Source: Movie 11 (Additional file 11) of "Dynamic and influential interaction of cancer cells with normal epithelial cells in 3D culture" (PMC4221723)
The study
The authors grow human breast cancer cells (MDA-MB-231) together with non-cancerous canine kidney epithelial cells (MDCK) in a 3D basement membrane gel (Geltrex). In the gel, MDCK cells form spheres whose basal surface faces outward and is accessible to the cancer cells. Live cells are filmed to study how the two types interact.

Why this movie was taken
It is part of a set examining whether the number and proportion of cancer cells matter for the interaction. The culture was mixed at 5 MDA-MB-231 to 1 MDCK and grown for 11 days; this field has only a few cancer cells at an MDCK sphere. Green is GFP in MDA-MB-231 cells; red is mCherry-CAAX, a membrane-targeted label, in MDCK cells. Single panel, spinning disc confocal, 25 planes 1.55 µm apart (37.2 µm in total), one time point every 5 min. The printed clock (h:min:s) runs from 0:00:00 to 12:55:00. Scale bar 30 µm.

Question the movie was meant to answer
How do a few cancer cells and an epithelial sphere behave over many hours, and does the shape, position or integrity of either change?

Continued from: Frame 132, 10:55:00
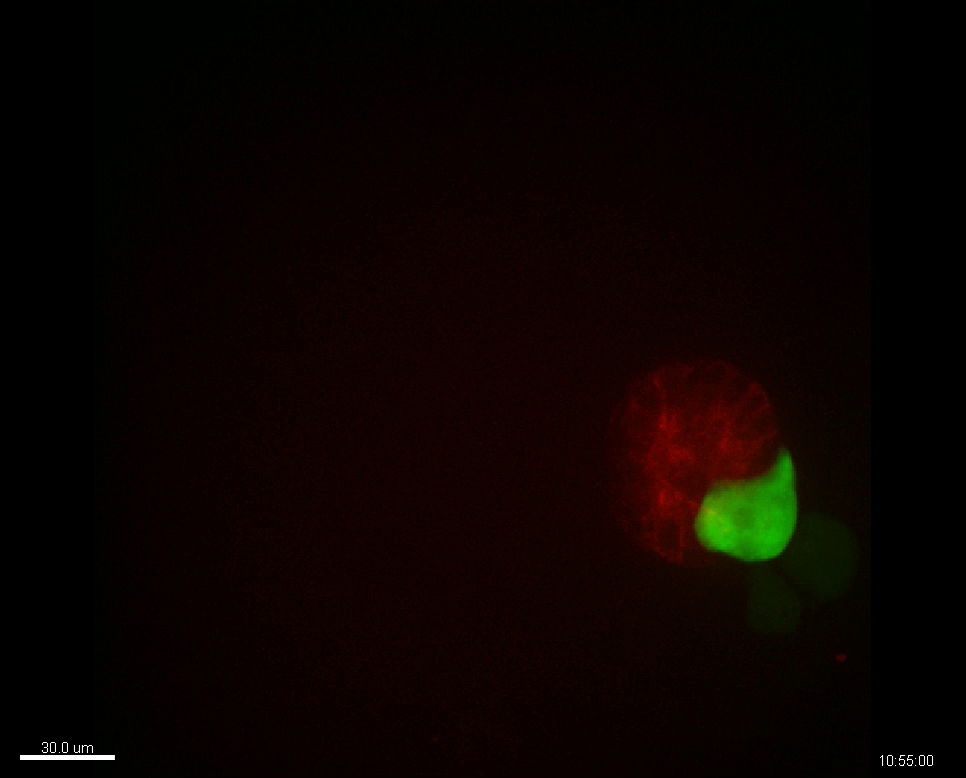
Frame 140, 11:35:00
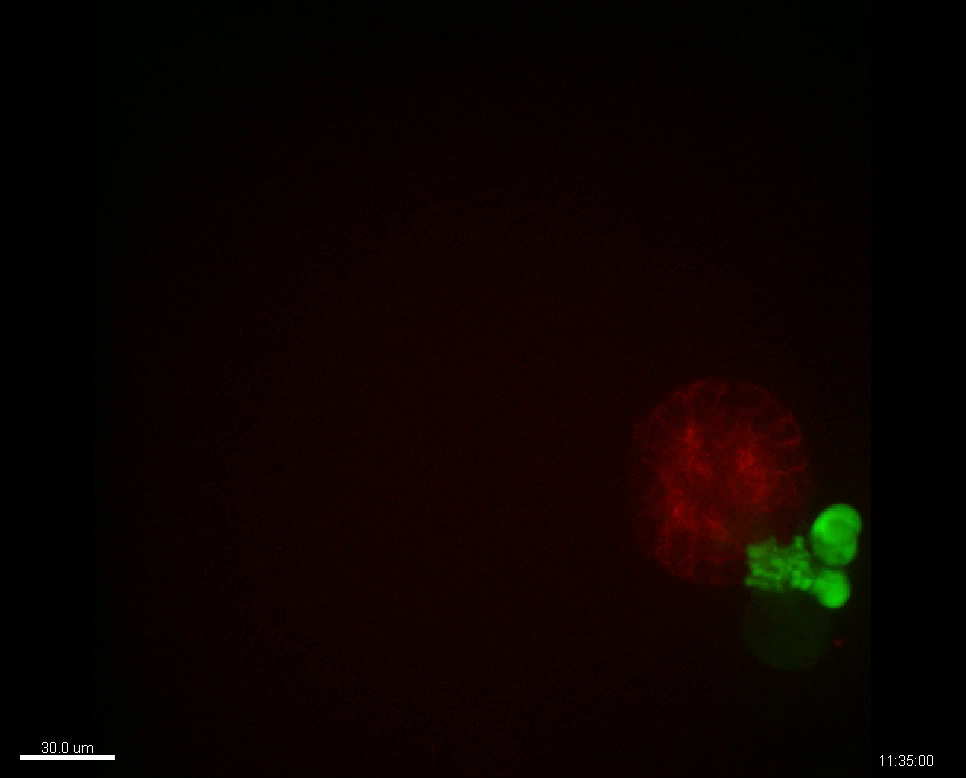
The bright cancer cell appears to be dying by apoptosis. By 11:10 it withdraws its horn and lobe from the epithelium and rounds up; the sphere slips back about 3 µm meanwhile, as if the grip had held some tension. Within five minutes its surface blebs, and by 11:20 a beaded cluster has parted from a smooth body, which becomes two smooth bodies by 11:35. In apoptosis generally, caspase-activated ROCK1 drives such actomyosin blebbing (PMC8087448). The fragments stay GFP-bright, so their membranes are probably still sealed, arguing against lysis. The trigger is unknown and phototoxicity is possible. If this was a tight pair, a smooth body could be a surviving cell.

The uncovered epithelium shows rounded cell outlines and no visible hole, favouring a lobe that lay over or indented it. However, a faint GFP patch, up to about 15 µm across, overlaps the sphere beside the debris at 11:25-11:35. It could be trailing membrane or an out-of-focus fragment, so shallow entry is not excluded.

From 11:20 the sphere advances about 11 µm and the mCherry-positive particle comes in about 3 µm, so advance does not require the bright cell's grip. The dim cells, now one rounded profile in projection beside the debris, may supply traction; stored matrix tension or sphere motility could also.

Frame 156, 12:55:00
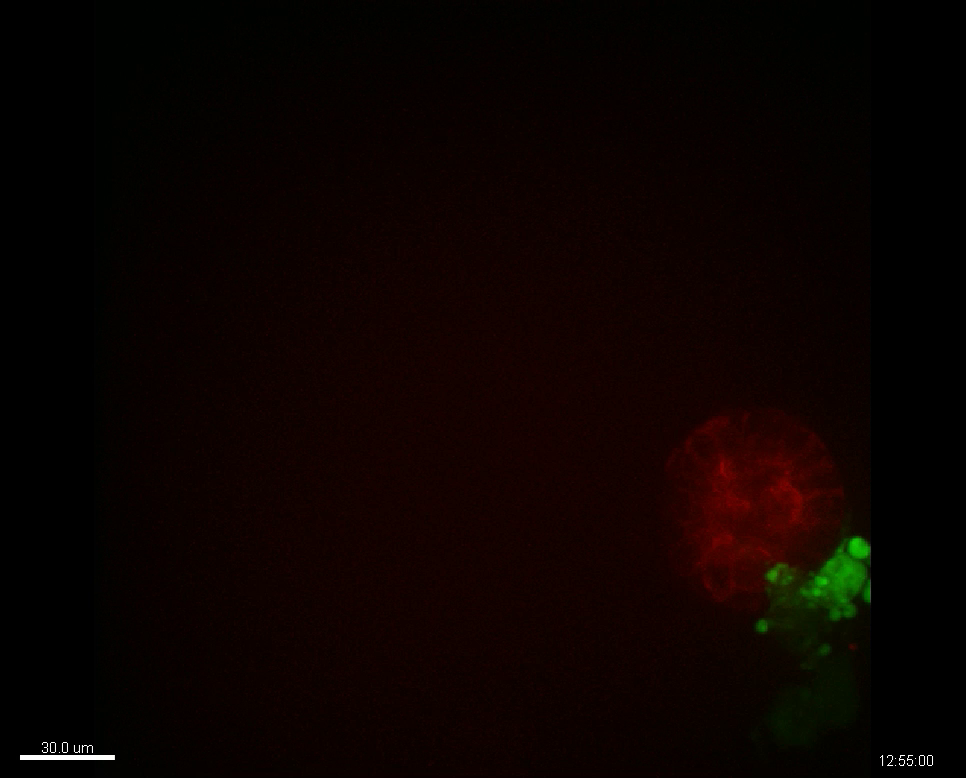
The bright cancer cell's breakdown continues, while the dim cells reshape reversibly. The smooth GFP-positive bodies left at 11:35 divide further, making a surviving tight-pair partner less likely. Many fragments remain GFP-bright and well outlined, still fitting apoptotic bodies. They stay at the epithelium's basal edge, some beyond view; faint GFP over the sphere at 12:30-12:35 does not show uptake by MDCK cells.

The rounded dim profile, in which the two dim cells overlapped, turns angular from 12:20 and throws out round lobes at 12:35-12:40. Most are drawn back by 12:55, leaving two adjoining bodies farther from the sphere, while mottled dim GFP stays among the debris. Lobes that retract fit bleb-driven migration or division after mitotic rounding better than death; the two bodies could be daughters or simply the two dim cells.

The sphere advances about 5 µm by 11:45, then slips back about 4 µm as the mCherry-positive particle moves a similar distance the opposite way. It advances roughly 11 µm between 12:15 and 12:40, as the dim cells reshape, and slips back about 3 µm. Paired recoil fits an elastic link through matrix or cell processes. The bright cell cannot be the only driver; dim cells, stored matrix tension, epithelial motility or cells outside the field remain possible. After nearly 13 hours, the epithelium has moved far but remains rounded, with no visible breach.

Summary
An MDCK sphere is an epithelium held together by cell-cell junctions, with its basal surface facing the gel. MDA-MB-231 cells adhere to that surface, probably through integrins, and move by protrusion and actomyosin contraction. At 0:00 one bright GFP-positive cell is flattened against the sphere, with a dim cell beside it and a dim spindle cell farther out in the gel. Over the next hours the attached cells spread, contract and slide past each other, repeatedly losing and regaining their grip. From about 1:40 the roughly 60 µm sphere travels toward its cancer-cell side in bursts, with small slips back, covering about 100 µm by 12:55. A distant speck shifts only about 15 µm, mostly after 7:00, so field drift cannot explain most of this. The bright cell cups the epithelium for about an hour after 9:50, then rounds, blebs and fragments from 11:10, as in apoptosis. The sphere still advances afterwards, while the dim cells throw out lobes and draw them back. Its outline stays rounded throughout, although its internal membrane pattern changes and no single lumen can be followed.

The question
The movie answers this partly. Position changes clearly: the sphere moves about 100 µm toward its cancer-cell side (compare 0:00, 4:50, 6:50, 9:15 and 12:55). Cancer-cell shape changes continually, whereas the sphere shows only local flattening or possible indentation. The bright cell loses its integrity after 11:10; the epithelium shows no visible breach, and the debris at 12:55 lies at its edge. However, overlapping planes in projection could hide a small gap or entry, and faint GFP overlaps the sphere briefly after 11:20. What moves the sphere is unresolved, because advance neither tracked the bright cell's grip nor ended with its death. One field without a cancer-free sphere cannot show whether cancer-cell number matters.

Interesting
First, the whole sphere migrates in bursts toward the cancer-cell side. Cancer-cell traction, matrix tension or epithelial motility could drive it. Its slip back of about 3 µm as the bright cell lets go near 11:10 suggests that the grip carried some tension. In Movie 5 of the same study, an MDCK cluster stays nearly still, then moves by more than its own diameter to join a stream of cancer cells, which also favours pulling. I am confident of the movement but not its cause. Embedded beads with traction microscopy, laser ablation of attached cells, myosin inhibition and cancer-free controls would help separate these.

Second, the bright cell fragments within minutes of leaving the epithelium, after hours of contact. Apoptosis is likely; whether detachment, epithelial contact or phototoxicity triggered it is unknown, and rounding may simply be its first step. A caspase-3 reporter, reduced light dose and matched cancer cells without spheres would test this. Longer imaging in single planes could show whether MDCK cells clear the fragments, and a chromatin label whether the dim cells' reversible lobing at 12:35-12:55 is division.

Third, an mCherry-positive particle near the spindle cell moves opposite to the sphere between 5:35 and 6:50 and again in the recoil at 11:45-11:50, but not consistently in between. It could be MDCK debris attached to a cancer cell or carried by strained matrix; I am unsure. Labelled matrix and a cancer-cell membrane marker would distinguish these.

